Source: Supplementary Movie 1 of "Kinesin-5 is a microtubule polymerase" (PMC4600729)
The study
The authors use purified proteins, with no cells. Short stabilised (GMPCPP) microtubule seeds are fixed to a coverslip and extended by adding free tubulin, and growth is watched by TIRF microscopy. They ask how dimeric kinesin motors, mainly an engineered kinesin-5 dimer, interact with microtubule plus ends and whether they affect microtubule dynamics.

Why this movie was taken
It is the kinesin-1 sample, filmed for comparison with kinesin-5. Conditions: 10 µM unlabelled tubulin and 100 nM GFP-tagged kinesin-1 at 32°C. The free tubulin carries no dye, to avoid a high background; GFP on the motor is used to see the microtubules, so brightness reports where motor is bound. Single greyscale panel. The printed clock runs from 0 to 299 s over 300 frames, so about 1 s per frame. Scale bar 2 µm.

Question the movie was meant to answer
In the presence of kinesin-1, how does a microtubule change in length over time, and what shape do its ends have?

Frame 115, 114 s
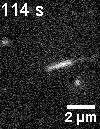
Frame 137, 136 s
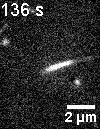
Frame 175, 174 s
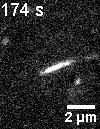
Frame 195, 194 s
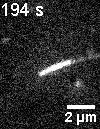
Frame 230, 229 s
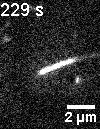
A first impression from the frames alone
Kinesin-1 signal builds up on one stretch only, without a visible plateau. Seen: the dense stretch goes from speckled at about 85-114 s to saturated along its length by about 230-299 s. The dim extension and the neighbouring spot stay close to their starting brightness. A global change in illumination or focus should affect all three. Known: other work reports that bound kinesin-1 can promote further binding to the same lattice and can alter the lattice. Inference: motors may be loading cooperatively, or binding in a form that does not walk off. Alternatives are settling toward the glass or a second microtubule joining alongside. Slow loading over minutes is unexpected for motors that turn over in seconds at fixed concentration, so a slow change in lattice, height or filament number is needed.

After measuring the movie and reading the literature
One motor-coated microtubule brightens, partly in one jump
In the one kinesin-1 movie available, a dense stretch of one microtubule really brightens while its dim neighbour does not; about a third of the rise in its left and middle parts comes in a one-to-two-second jump as its loose end swings into place, and the cause of the rest could not be tested.

What could not be tested comes first: the movie has no tubulin or seed channel, no height measure, no bleaching and no unclipped data, and there is no second kinesin-1 movie. The cause of most of the rise is therefore undecided, and everything here rests on one stretch of one microtubule.

The microtubule is visible only through kinesin-1-GFP: a short dense stretch and a dim extension on the same line. The first reader saw the dense stretch fill with light over minutes and suggested cooperative or non-walking binding, with settling or a second filament as alternatives.

The selective brightening is seen. Saturation-aware fits give roughly 1.6-fold in the middle and right, more on the left where the tip also grew. The extension gains 5-13%, and the spot and far background are flat. A lamp, focus or display drift is not the main cause.

The time course is not one smooth climb. The stated start is a local low. Between frames 161 and 162 the fuzzy left end snaps into a sharp line, its axis turns by 3-4 pixels, and the tip window jumps by 63 grey levels against a null maximum of 30. The jump fades along the stretch and is absent at its right end, in the extension and in the spot. That is a change of filament position in this one event. Whether an end dropped down or a branch joined is unknown; haze expected to vanish with a joining branch did not.

The snap is a minority of the change: about 30% of the left rise, 34% of the middle, none of the right, which rises later and unsteadily. A halo and left-side broadening develop mostly after 200 s, suggesting material beside or above the line, though skirts of a clipped bright object contribute. A plateau cannot be judged, because simulated amplitudes of 260 to 600 look alike in the clipped core.

Inference: filament position, growth or number explains most of the whole rise with about even odds; slow or cooperative motor loading remains at about one in four for the remainder. Cooperative kinesin-1 decoration is already reviewed (PMC10022682) and splayed ends annealing appear in the source paper with kinesin-5 (Fig 3f), so either would be a new case of a known kind. The source paper does not report the brightening in the text, figures or supplement examined. Neither kinesin-5 movie shows a matching climb in the segment measured. Low interest: n=1, cause untested.

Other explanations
1. Slow or cooperative kinesin-1 loading (~25% as main cause of the remainder). For: outside the step the middle still rises (219 to 272 after it) and the right rises ~125 to ~202; cooperative bright/dim decoration is reviewed in PMC10022682. Against: cannot make the hinge-like jump; the dense/dim junction moves only ~1.3 px relative to the spot, so the dense state does not spread; the right part is unsteady rather than self-reinforcing.
2. Local aggregation of motor or tubulin on the stretch (~15%). For: late broadening and halo. Against: no explanation of the snap.
3. GMPCPP seed affinity: could give the starting contrast (dense ~3.5-4x the extension) but not the change, nor the bright newly grown left part; ~35% as part of the static contrast. The Cy5 seed channel is not in the movie, so the seed position is unknown.
4. Global illumination, focus or display drift (<3% as main cause): extension +5 to +13%, spot and far background flat.
5. Display clipping: shown to hide any plateau and exaggerate evenness; does not create the rise.

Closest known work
Nearest opened: PMC10022682, a review of cooperative kinesin-1 binding, lattice expansion by static kinesin-1 and GMPCPP preference of the KIF5C motor domain; the primary papers it cites (Vilfan 2001, Muto 2005, Roos 2008, Peet 2018, Shima 2018) were not opened. Same: strongly and weakly decorated regions. Differs: lattice state is unmeasured here and the rise includes a mechanical jump. PMC4600729 (source, opened): Fig 3f, annealing of a splayed end under kinesin-5; differs in motor and in marked curling. PMC6139881 (opened in part): kinesin-1 density expected to be mostly uniform along a microtubule at steady state. PMC9730755 (opened in part): kinesin-1 clusters with depletant in bundles, neither stated here. PMC6616649, PMC6200392: search openings only. Left as new: only an unexplained minutes-long rise on one stretch, n=1.

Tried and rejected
Against my geometric reading: step share only ~30%, ~34% and 0% in left, middle and right; haze below the axis did not vanish at the snap (48.7 to 55.8); x 54-62 step is within the null. My earlier claim that geometry explains most of the rise (70%) was lowered to ~50%. A fixed-width fit suggested a true core plateau after 160 s, but clipping plus compression can mimic it, so it was dropped; the flank measure replaced it. That measure depends on an assumed line width and halo, and its low values are clamped at 120, so early right and left values are upper bounds. Left-segment profiles before frame 100 in a check are invalid (window past the tip) and not used. Global gain or focus change rejected. The dark hole beside the spot is nearly static (~0.6 px while the spot drifts ~3 px), a background feature. A check crashed partway and was redone. Ten searches of open titles and abstracts found no report of this time course; that is weak evidence of absence.

